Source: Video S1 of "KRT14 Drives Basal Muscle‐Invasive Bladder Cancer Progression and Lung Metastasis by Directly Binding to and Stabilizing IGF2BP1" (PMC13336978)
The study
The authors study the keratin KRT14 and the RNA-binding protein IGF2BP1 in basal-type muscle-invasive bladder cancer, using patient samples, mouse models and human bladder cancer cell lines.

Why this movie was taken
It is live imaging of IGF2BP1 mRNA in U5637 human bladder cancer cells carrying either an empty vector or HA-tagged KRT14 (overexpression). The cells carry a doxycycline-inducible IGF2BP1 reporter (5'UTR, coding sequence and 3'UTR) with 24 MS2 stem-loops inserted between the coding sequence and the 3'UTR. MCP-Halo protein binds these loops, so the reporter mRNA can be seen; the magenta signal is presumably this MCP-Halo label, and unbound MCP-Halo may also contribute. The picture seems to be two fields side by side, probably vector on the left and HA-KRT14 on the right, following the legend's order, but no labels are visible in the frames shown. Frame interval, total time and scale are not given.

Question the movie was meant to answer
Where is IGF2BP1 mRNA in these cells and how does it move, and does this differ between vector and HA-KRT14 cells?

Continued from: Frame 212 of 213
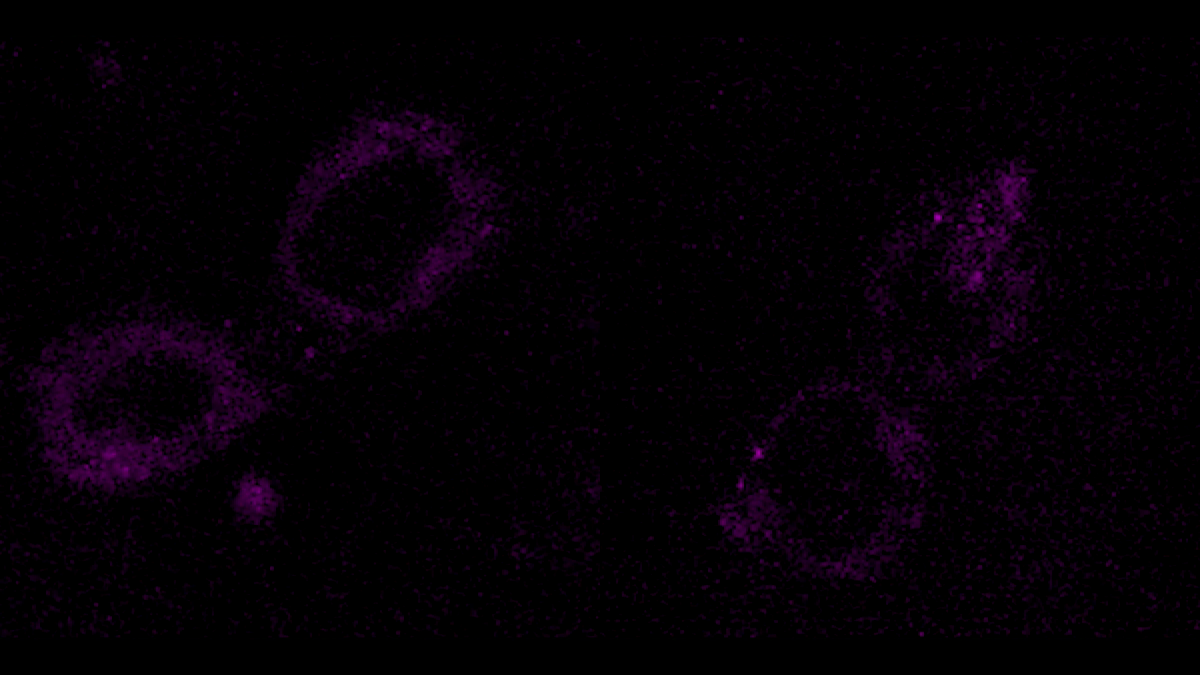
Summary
Doxycycline drives transcription of the IGF2BP1 reporter in the nucleus. After export, the mRNA can diffuse, be translated, be transported or be held in mRNP assemblies, and MCP-Halo bound to its MS2 loops marks where it goes. From frame 1 to 212, MCP-Halo stays cytoplasmic in all four cells, with largely dark nuclei and no evident wave of export. The coat protein listed for the study carries a nuclear localisation signal, which in other MS2 systems gathers free coat protein in the nucleus (PMC6913125). Dark nuclei therefore suggest little free MCP-Halo, though nonspecific dye remains possible.

The presumed vector cells keep a broad, mostly diffuse pool, but the lower one holds a nuclear-rim punctum from about 57 to 157 and a brighter perinuclear zone from about 160 on. The presumed HA-KRT14 cells have a fainter pool with sharper puncta. These recur at the lower cell's outer corner (33–54, 59–66, 83–96) and in the upper cell's protrusion. In the upper cell, a patch in the nuclear area joins the cytoplasm from about 97 to 112, and grains later increase between nucleus and tip (187–212). Local mRNP confinement could explain this, as could vesicles, shape change or focus. Keratin is not visible, so its part is inferred.

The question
The movie answers partly. It places the MCP-Halo signal in the cytoplasm of both groups. The number of distinct puncta per picture does not separate the groups: about 2 and 3 in the vector cells, about 2 and 4 in the HA-KRT14 cells. Their contrast does. The brightest punctum averages about twice the typical cytoplasmic level in each vector cell and about four times in each HA-KRT14 cell, partly because the HA-KRT14 pool is dimmer. Place differs too: protrusion, shoulder and corner in HA-KRT14 cells, mainly beside the nucleus in the lower vector cell.

Movement is answered poorly. The file holds 89 distinct pictures, each repeated for two or three frames, with no stated interval. Some puncta can be followed while they stay nearly in place: the vector rim punctum (57–157) and the HA-KRT14 shoulder puncta (169–212). Faster ones lose their identity between pictures, so speed, direction and motor transport remain unknown. Two cells per group, unlabelled sides, unequal signal and possible nonspecific dye prevent attributing the difference to KRT14.

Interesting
First, HA-KRT14 cells reuse peripheral sites, while the longest-lived single punctum belongs to a presumed vector cell and sits on its nuclear rim. Keratin-rich pockets might retain mRNPs at the edge, or vesicles might gather at both sites. Confidence in recurrence is fairly high, in mechanism low. Imaging keratin, a vesicle marker and MS2 smFISH together, with fast volumetric tracking and a reporter lacking MS2 loops, would separate these.

Second, the patch in the upper HA-KRT14 cell starts as an island within the nuclear area (1–84) and ends as the inner tip of a cytoplasmic wedge (from about 107), and the lower vector cell also gathers signal beside its nucleus late on. A nuclear indentation holding organelles and mRNPs is the likelier reading, a transcription site less so. A lamin or DNA label, Golgi and lysosome markers, z-stacks and intronic smFISH would decide.

Third, the lower vector cell becomes rounder, while the mass on its edge stays nearly in place; the neck between them thins from about 120 and a gap remains from about 145. The cell may have left behind an adherent cytoplasmic fragment carrying mRNA, or a thin neck may be out of focus. Separation in this plane is fairly certain, true detachment is not. A membrane label with z-stacks, plus smFISH, would test both.

